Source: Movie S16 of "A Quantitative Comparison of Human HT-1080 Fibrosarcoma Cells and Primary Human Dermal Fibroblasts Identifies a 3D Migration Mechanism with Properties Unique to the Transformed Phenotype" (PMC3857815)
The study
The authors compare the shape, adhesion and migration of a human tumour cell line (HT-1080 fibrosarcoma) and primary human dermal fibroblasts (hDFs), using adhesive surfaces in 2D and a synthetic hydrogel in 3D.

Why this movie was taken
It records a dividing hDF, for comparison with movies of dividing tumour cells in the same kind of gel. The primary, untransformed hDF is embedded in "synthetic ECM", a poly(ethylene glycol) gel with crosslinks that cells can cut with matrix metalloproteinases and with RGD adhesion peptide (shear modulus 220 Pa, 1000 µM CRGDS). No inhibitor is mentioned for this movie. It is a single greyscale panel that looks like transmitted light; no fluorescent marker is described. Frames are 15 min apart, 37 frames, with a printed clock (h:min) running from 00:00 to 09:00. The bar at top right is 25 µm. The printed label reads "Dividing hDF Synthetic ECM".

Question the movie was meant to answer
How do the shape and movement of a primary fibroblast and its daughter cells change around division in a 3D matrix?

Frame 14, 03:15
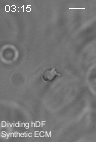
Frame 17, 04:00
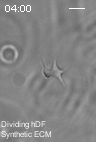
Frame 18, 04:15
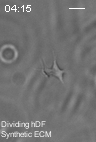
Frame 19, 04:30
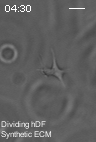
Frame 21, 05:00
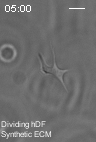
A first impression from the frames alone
The daughters' first movement, and the arm that survives their parting, lie along the mother's abandoned track. Seen: the mother collapsed along her own long axis. The first spike after rounding (02:45) points back along that axis, to about where her rear process ended at 00:00, and the joined body then moves about 20 µm that way by 03:15. Later the star-shaped daughter spreads mainly across this axis. Its upper and lower arms are lost or shortened, and the side arm that persists into 06:00–06:30 reaches into the area once filled by the mother's body, to within about 5–10 µm in projection. Inference: a cut channel, leftover fibres or deposited matrix may act as a memory in the gel that guides the daughters and favours one arm. Established: on flat surfaces, retraction fibres left by a rounding cell can guide re-spreading. The other arms entered gel not visibly used before, and overlap in one plane could be chance.

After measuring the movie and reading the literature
Dividing fibroblast first returns along its mother's path
In the one division filmed, a skin fibroblast rounded up in a soft gel and its still-joined daughters first moved back along the line the mother had just left, but both daughters then left that line, and the movie cannot show whether anything in the gel guided them.

The tests that would decide this cannot be run here: the depth of the old track, a map of cut gel, a protease inhibitor at rounding, and more than one division. What follows is 1 of 1 fibroblast divisions.

A fibroblast in a gel must usually cut its way. If a dividing cell leaves a passage, her daughters might use it first. The early part of that story is seen. The mother lay on an axis of 16-17°, shortened along it and became a ball on her own axis line. After division the first spike pointed back along that axis (15°, but ±14° for reading error), and the joined daughters moved 24 µm at 12° ±8° by 03:15. When the mother's footprint is turned about the ball, the true angle ranks in the top 1.4-7% from 03:00 to 05:45. The test finds the shortening mother and gives zero for the other daughter and an upward mitotic spike. Using the other possible reference object, the movement is 21 µm at 13°, so drift does not make it; the ranks weaken to as low as the top 11% in some variants.

The later part does not hold as told. At 05:45 the side arm lies in the old track. But the lower end, outside it, also persists and becomes the front; by 06:45 overlap is 0.01, and the side arm becomes a tail that retracts. The other daughter leaves the track entirely.

Guidance is possible, about 45%. Against it: the return was no faster than the daughter's later movement; fibroblasts in this gel often change direction anyway (Fig 3D); the one Movie S4 fibroblast that shortened without visible division grew out about 60° from its old axis. Visible mitotic spikes point elsewhere. Channel, unresolved fibres and deposited matrix are not separated.

No other movie opened offers a usable second case (0 of 5). The paper prints stills of this cell in Figure S9H and describes early protrusions and apparently random migration, not the return.

The idea is known. Daughters on flat surfaces retake the mother's footprint along retraction fibres (PMC7614879), and the mother's tracks shape division in collagen (PMC4872764). What is left is one example in a synthetic gel, after nearly full rounding, of a return that did not last.

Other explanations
1. Chance, or an ordinary unguided reversal: about 35%. For: n=1, noticed afterwards; hDFs change direction often (DTO/TD about 0.47 in Fig 3D); a random in-plane direction falls within ±15° of the axis about 8% of the time; behaviour from 06:00 is off track. Against: the joined pair, not only one process, moved that way after nearly full rounding.
2. Axis inherited inside the cell (long-axis rule), no cue in the gel: about 15%. For: mother's long axis predicts division axis in 3D collagen (PMC4872764). Against: rounding was nearly full (ecc mostly 0.2-0.5) and the joined body moved one way.
3. Registration artefact or gel recoil: under 5%. Measured against either the ring or the disc, the body moves 21-24 µm at 12-13°.
Separate sub-claim, that the track selects the winning arm: about 5%. The off-track lower end became the front and the in-track arm the tail.

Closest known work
Nearest: PMC7614879 (Ganguli 2023; opened, keyword passages). It states from earlier work, and shows in control MCF10A cells, that daughters retake the mother's footprint, guided by retraction fibres that keep a memory of interphase shape. Same: return to the mother's footprint. Differs: flat substrate, epithelial line, fibres seen.
PMC4872764 (2015; opened, keyword passages): in 3D collagen, microtracks made by the mother's protrusions confine mitosis, and her long axis predicts the division axis. Same: the mother's track matters in 3D. Differs: most cells stay elongated; tumour lines; collagen; in the passages read, no test of daughters re-entering after full rounding.
PMC7619237 (abstract opening only; not opened): isomorphic division keeps pre-mitotic shape.
A title search for a remembered paper on contractile forces and 3D division did not return it, so it is untested.
Left as new: one example of a transient return in a synthetic gel after nearly full rounding, with no resolved fibre toward the old body.

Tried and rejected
Drift as the cause: rejected with both reference objects. Track choosing the surviving arm: rejected. Faster movement in the old track: not found. Visible mitotic spikes predicting the first return: not supported. Automatic outlines were poor for thin star arms and at 03:00, so arm angles come from hand-read tips with 7-14° error. Rotation ranks at 03:00 depend on the area next to the ball and vanish with a wider exclusion zone. Search for a second usable division in S1, S3, S4 and S13: none.

